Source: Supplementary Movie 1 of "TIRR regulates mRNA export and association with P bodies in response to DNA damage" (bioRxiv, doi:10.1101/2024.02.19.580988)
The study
TIRR is known as a partner of the DNA repair factor 53BP1. The authors study human cells with and without DNA damage and test where TIRR is located and what it does with the RNAs it binds.

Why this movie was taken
It is the no-damage condition of a live photoactivation experiment; companion movies show irradiated cells with or without leptomycin B, an inhibitor of the export receptor XPO1. U2OS cells were transfected with TIRR fused to photoactivatable GFP (green, much brighter after violet light) and mCherry-LaminB1 (red, marks the border of the nucleus). A violet laser (given as 413 nm in one place, 405 nm in another) was aimed at a single point within a nucleus, then cells were filmed on a spinning disc confocal. Single merged view; images are stated as every 4 s for 2 min. No clock, scale bar or mark of the activation point is visible in the frames supplied, and the exact moment of activation is not stated.

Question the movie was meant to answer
In cells without induced damage, where is the green signal after activation, and does its level in the nucleus or cytoplasm change over time?

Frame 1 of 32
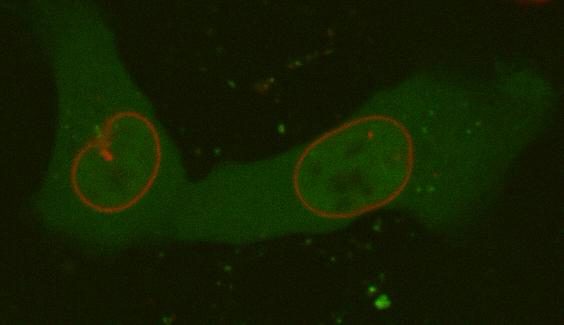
In these two U2OS cells, TIRR shuttles or stays put across a boundary that the movie makes visible: lamin B1 lines the inner nuclear membrane, and anything crossing that rim must use the nuclear pores. TIRR is a small RNA-binding protein known from other work to hold 53BP1 through its Tudor domain, keeping it off chromatin until damage releases it. Fused to GFP it is about 50 kDa, and larger if dimeric, as TIRR tends to be [PMC5974088], so passive passage through pores should be slow and rapid crossing would suggest carrier-assisted transport. Violet light aimed at one nuclear point brightens the TIRR molecules passing through the beam, so their spread reports mobility within the nucleus. A later cytoplasmic gain may report export, but the beam can also reach cytoplasm above and below the nucleus, so an immediate gain is ambiguous.

At present the TIRR signal is weak and diffuse in both nucleus and cytoplasm, with no bright point source, so this is probably before activation; the dim glow may combine unactivated fusion protein and autofluorescence. Within the larger nucleus, darker patches are probably nucleoli, from which TIRR appears relatively excluded. Both lamina rims are continuous; the neighbouring nucleus is deeply indented, with lamin gathered at the fold, while the larger one holds a small lamin spot, perhaps an envelope infolding or an aggregate.

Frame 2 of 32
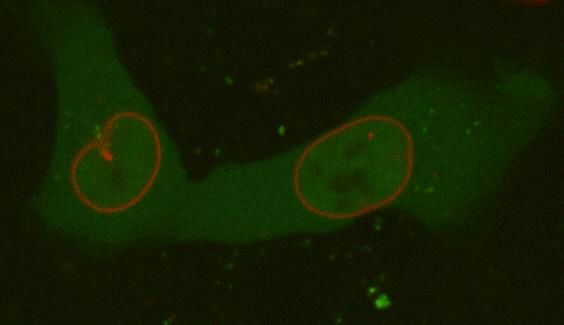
TIRR's distribution does not measurably change over this interval, nominally about 4 s: both nuclei and their cytoplasm keep nearly the same weak, diffuse glow, and the lamin B1 rims stay continuous, with no sign of leakage across the envelope. The darker patches, probably nucleoli, persist in the larger nucleus, so TIRR remains relatively excluded from them.

Both nuclei glow about 1.3 times as brightly as the cytoplasm around them. That the two cells share this modest nuclear excess, and that neither shows a point source, fits a resting distribution before the pulse. If the glow is mainly unactivated TIRR, the protein occupies both compartments without induced damage, with only a mild nuclear bias; autofluorescence could contribute in either place.

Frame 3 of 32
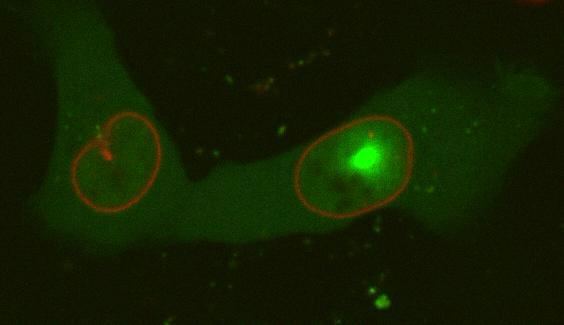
The larger nucleus now contains a dense pool of newly activated TIRR at one point in its interior. This shows the violet pulse landed between these two frames or during this exposure, so the earlier weak glow was the pre-activation baseline.

Around the spot, signal falls off as a halo reaching toward the nearest lamina, while the far end of the nucleus stays dim. Activated molecules are probably already diffusing outward, although light from the violet beam or out-of-focus fluorescence could add to the halo, and the saturated core hides its true profile. The steep gradient means mixing is incomplete: either the pulse was very recent, or binding to RNA, 53BP1 or other partners slows TIRR. Nearby probable nucleoli remain dark.

The cytoplasm and the neighbouring cell do not clearly brighten, so no export is detectable yet.

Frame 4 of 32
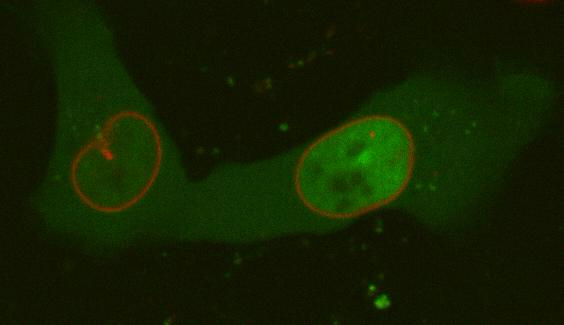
Activated TIRR has spread from the point of the pulse through almost the entire nucleoplasm within about one frame, nominally 4 s, so most of it is highly mobile. The saturated core has collapsed while the previously dim far end has brightened, as expected for diffusion; continued activation after the last frame could have added to the rise. This favours a very recent pulse over strong binding as the reason for the steep gradient I described, and any partner binding by most molecules must be brief or leave them mobile.

Mixing is only partly done: the pulsed side has gained roughly twice as much as the far side. A small bright remnant at the pulse site probably marks slower or bound TIRR, perhaps including a response to local violet-light damage.

Probable nucleoli now stand out as dark areas, including one beside the remnant that the glare had hidden, confirming relative exclusion. The nucleoplasm has about doubled in signal, and the level still drops steeply at the lamin B1 rim. The cytoplasm nearest the nucleus has nevertheless gained about 6%, while the neighbouring cell has not. So fast a gain is most simply TIRR that the violet beam activated in cytoplasm above or below the nucleus, though quick exit of a small fraction is possible. For most molecules, crossing the envelope is much slower than intranuclear mixing.

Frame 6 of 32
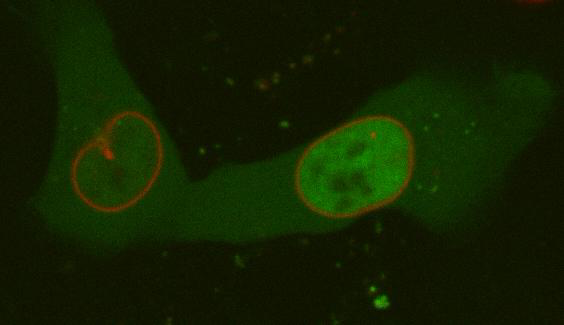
TIRR completes most of its mixing within the nucleus over these nominal 8 s. The remnant at the pulse site fades until it stands out only modestly, and the excess on the activated side evens out toward the far end. The slower molecules I inferred there were therefore held mostly for seconds. They probably bound and released RNA, 53BP1 or other partners, or were just the tail of diffusion; some bleaching of the spot could add to its loss. Its decay argues against stable trapping and weakens my suggestion that TIRR was responding to laser damage, since recruitment would be expected to hold or build the spot.

Activated TIRR has had time to reach every part of the nucleoplasm, yet the probable nucleoli stay dark, so their exclusion is not just slow entry. Beyond the lamin B1 rim, the cytoplasm of this cell is now about 8% above its starting level near the nucleus and 5 to 6% farther out, having risen near the nucleus first, while the neighbouring cell is almost flat. A small mobile pool is spreading outward through the cytoplasm. Its speed fits cytoplasmic TIRR activated by the beam, or an early escape of a few molecules; the nucleus shows no clear loss.

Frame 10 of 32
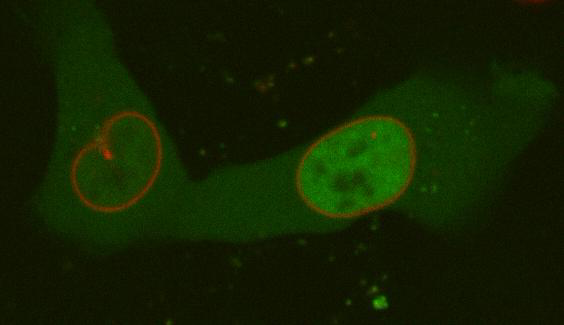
Activated TIRR is now close to fully mixed, and most of it stays inside the nucleus. Over these nominal 16 s, the excess at the pulse site shrinks to a faint patch between probable nucleoli, a place that was already slightly brighter than its surroundings before the pulse. With no spot building up, lasting recruitment to laser damage looks less likely still. The probable nucleoli remain dark.

Nuclear signal shows no clear decline beyond flicker. In the cytoplasm, the gain near the nucleus has stopped growing at about 8%, while more distant parts catch up to 6 or 7%. Because almost no activated TIRR has reached the cytoplasm to return, steady export from a nearly full nucleus should keep adding signal near the envelope. A quick step followed by spreading instead fits a single early dose, most simply cytoplasmic TIRR caught in the violet beam. Most nuclear molecules therefore appear to leave slowly without induced damage, perhaps because the fusion's size slows passage, because carriers rarely engage it, or because it binds nuclear partners.

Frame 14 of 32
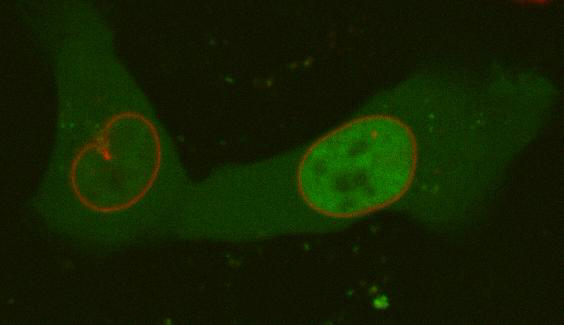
The activated TIRR remains a mixed, nuclear pool over these nominal 16 s. The nucleoplasm stays bright up to the lamin B1 rim with no change beyond flicker, and the probable nucleoli stay dark. The cytoplasm creeps up only slightly, to about 9% above its starting level near the nucleus and about 11% in its far part, and the neighbouring cell stays within about 1%.

Nuclear retention now extends to roughly 44 s after activation was first visible, several times longer than TIRR took to cross the nucleus. Most molecules have therefore probably had repeated chances to meet nuclear pores, so the slow step in leaving is likely passage through the pore or recruitment by an export carrier, not travel to the envelope. The fusion's size alone could make passive exit take minutes, so no nuclear anchor is required. Brief binding to RNA or 53BP1 could still contribute. The small cytoplasmic rise could be further spread of the early cytoplasmic pool, a slow leak from the nucleus, or both.

Small cytoplasmic granules, probably vesicles, shift position beside the nucleus, so the cytoplasm remains active.

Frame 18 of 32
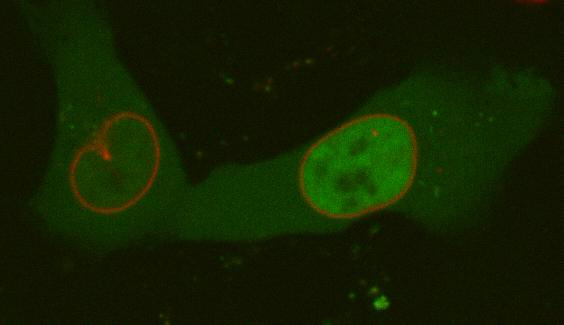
Activated TIRR stays largely confined to the nucleus. Over these nominal 16 s its level in the nucleoplasm changes little more than the flicker between frames, and the probable nucleoli stay dark. TIRR does not build up again at the pulse site, and the lamin spot inside the nucleus shows no obvious TIRR enrichment.

The cytoplasm outside the continuous lamin B1 rim adds about another 1% and now sits some 10% above its starting level, against a doubled nucleus. Retention now spans about 60 s after activation was first seen, while mixing took seconds. Export and bleaching would both dim the nucleus, so its steadiness suggests that both are small, and most molecules probably remain nuclear for minutes without induced damage. If the faint cytoplasmic glow is partly TIRR, the nuclear and cytoplasmic pools probably exchange slowly. The frames still cannot tell nuclear binding from a slow pore step.

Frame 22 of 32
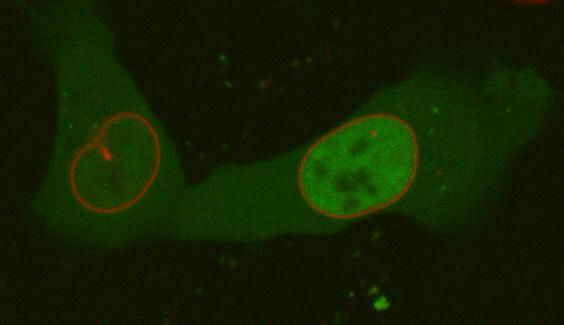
Activated TIRR is still held in the nucleus, about 76 s after activation was first seen. Over these nominal 16 s the nucleoplasm dims by about 2%, but the nucleus's outline has also widened by roughly 3% since the pool became mixed, so its summed signal hardly changes. The nucleus may be flattening or shifting in focus, which would dilute the signal without any exit. The probable nucleoli remain depleted.

The cytoplasm gains less than 1% more, and the neighbour rises about as much, so continuing export is not detectable here. Even if all of the nuclear dimming since mixing were exit, the half-time would be roughly 10 minutes, against seconds for mixing. Imaging light could activate more TIRR and partly mask loss, but the unpulsed neighbour rises by only 1 to 2%, which argues against a large effect.

The lamin-lined fold in the neighbouring nucleus is becoming shallower. At the far edge of the activated cell, a gap deepens between lobes of the thin sheet, beside a fine projection. Both probably reflect ordinary cell movement, and neither accompanies a clear change in TIRR.

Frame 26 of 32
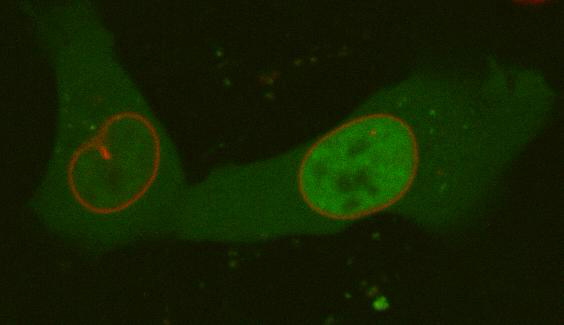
Activated TIRR remains a well-mixed nuclear pool about 92 s after activation was first seen. The nucleoplasm has become slightly dimmer, by about 3% since mixing was complete, while the nucleus's outline stays slightly widened; dilution, a focus shift, bleaching or slow exit could each account for so small a fall. Over these nominal 16 s the cytoplasm beyond the lamin B1 rim shows no further consistent gain above its earlier 10% or so, so I do not read the dimming as export. If all of it were exit by a simple one-step process, the half-time would still be around 10 minutes or more. The probable nucleoli remain depleted of TIRR.

The cell's far edge keeps remodelling: a thin projection persists while the gap beside it lengthens into a slit within the sheet, probably ordinary protrusion and retraction driven by actin. Such changes in shape are hard to explain by a focus shift alone, and show an active cell whose TIRR distribution stays nearly steady.

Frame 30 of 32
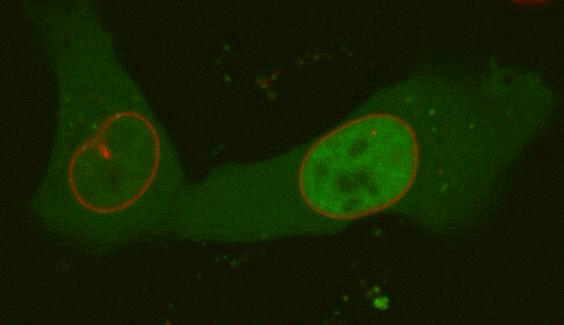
Activated TIRR is still held in the nucleus about 108 s after activation was first seen. The slight dimming I noted last time has barely progressed, the cytoplasm outside the intact lamin B1 rim rises by about 1%, no more than the neighbour does, and the probable nucleoli stay depleted. If the whole nuclear decline were exit, the half-time would be more than 10 minutes.

That estimate assumes little return: prompt re-import of exported TIRR could also keep the nuclear pool steady and hold the cytoplasm at a small plateau. If the pre-activation cytoplasmic glow was largely TIRR, however, the two compartments were nearly balanced at rest, and fast shuttling should have brightened the cytoplasm far more than 10%. That favours slow exchange; if the glow was mostly background, re-import remains possible.

At the cell's far edge, the slit-like gap shortens into a small, rounded, enclosed hole, probably as the thin sheet closes in around it, while TIRR's distribution stays nearly unchanged.

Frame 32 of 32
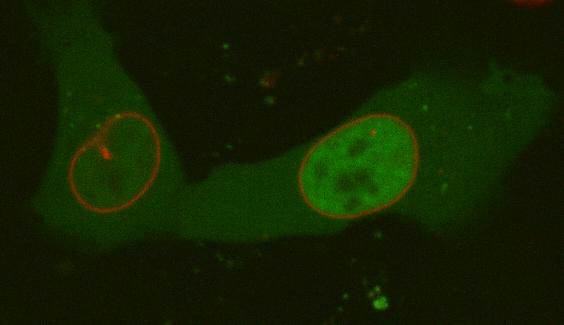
Activated TIRR ends the movie much as it has been since mixing: spread through the nucleoplasm, depleted from the probable nucleoli and bounded by an intact lamin B1 rim. Over these nominal 8 s neither nucleus nor cytoplasm changes much beyond flicker. About 116 s after activation was first seen, the nucleoplasm is 4 to 5% dimmer than when mixing was complete, in a nucleus whose outline is about 3% wider, and the cytoplasm sits a little over 10% above its starting level. Even if the dimming were all exit, its half-time would be roughly 10 minutes or more, again assuming little return.

For this one cell without induced damage, TIRR therefore moves freely within the nucleus in seconds, but most of it stays nuclear for two minutes. Mobility was visible only while the gradient lasted; a uniform pool cannot show whether TIRR later bound more tightly. Slow pore passage, brief nuclear binding and prompt re-import also remain unseparated. The irradiated companion movies can test whether damage speeds TIRR's exit, and leptomycin B whether that exit needs XPO1; this movie supplies the baseline.

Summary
TIRR in this undamaged cell moves freely within the nucleus but mostly stays there. The violet pulse marks mainly a nuclear subset of TIRR, while lamin B1 outlines the envelope whose pores it must cross to exit. Before activation (0 to about 4 s, nominal times), nucleus and cytoplasm glowed weakly, the nucleus about 1.3 times as brightly. At about 8 s a dense activated pool appeared at one nuclear point. By 12 s it had reached most of the nucleoplasm, though the far side had gained only half as much as the pulsed side; by about 36 s the pool was nearly uniform. Within about 12 s of the pulse the same cell's cytoplasm also rose by 6 to 8%, near the nucleus first and then farther out. It reached about 10% by 68 s, then changed no more than the unpulsed neighbour. A quick step that levels off while the nucleus stays full is most simply cytoplasmic TIRR activated in the beam, though a small early exit is possible. TIRR stayed depleted from probable nucleoli to the end. Mixing in seconds but retention for about two minutes places the slow step after travel within the nucleus. Slow pore passage, poor export-carrier recruitment, brief nuclear binding or prompt re-import could each explain this. Both lamina rims stayed continuous.

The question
After activation, most signal is in the nucleus: first at the pulse site (frame 3), then across the nucleoplasm (frames 4 to 10), bounded by the lamin B1 rim. From frame 10 to 32 its nuclear level falls only 4 to 5%, while the nuclear outline widens by about 3%, so summed nuclear signal is nearly constant. The cytoplasm does change, but little: about 8% up by frame 6, about 10% by frame 18, and no clear further gain beyond the neighbour's 2% drift. The movie therefore answers that there is no strong nuclear loss or cytoplasmic build-up in this cell; it cannot exclude a slow leak, with a half-time of roughly 10 minutes or longer. In the irradiated companion without leptomycin B, the cytoplasm rises far more, by about 60 to 70%, and activated nuclear signal falls by about a sixth. Its activation spot, however, reached the nuclear edge and the cytoplasm brightened at once, so part of that rise may be direct activation; one cell each cannot settle the damage effect. Other work finds TIRR nuclear before damage and exported through XPO1 after it [PMC11618752].

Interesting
First, TIRR stays out of the probable nucleoli long after mixing (frames 4 to 32). It may lack binding partners there or be excluded by their dense phase. I am confident of the depletion, less of the identity. A nucleolar marker, free photoactivatable GFP and RNA-binding mutants would test this.

Second, the early cytoplasmic gain spreads outward within seconds while the nuclear pool holds. I am confident that it is confined to the pulsed cell, less of its source. Pulsing the cytoplasm alone, or free photoactivatable GFP and leptomycin B in undamaged cells, would separate beam activation from export. The pulse-site remnant in frame 4, mostly gone by frame 10, could be briefly bound TIRR or merely the diffusion tail; faster imaging with binding mutants would help.

Third, the neighbouring nucleus's indentation becomes shallower, and by frame 32 its outline looks nearly smooth, with a lamin streak remaining inside. The envelope may be closing over a deep fold as cytoskeletal forces change, or the nucleus may have rotated or shifted in focus. I am moderately sure of the shape change, unsure of its cause. Three-dimensional imaging with actin and microtubule inhibitors would test it.

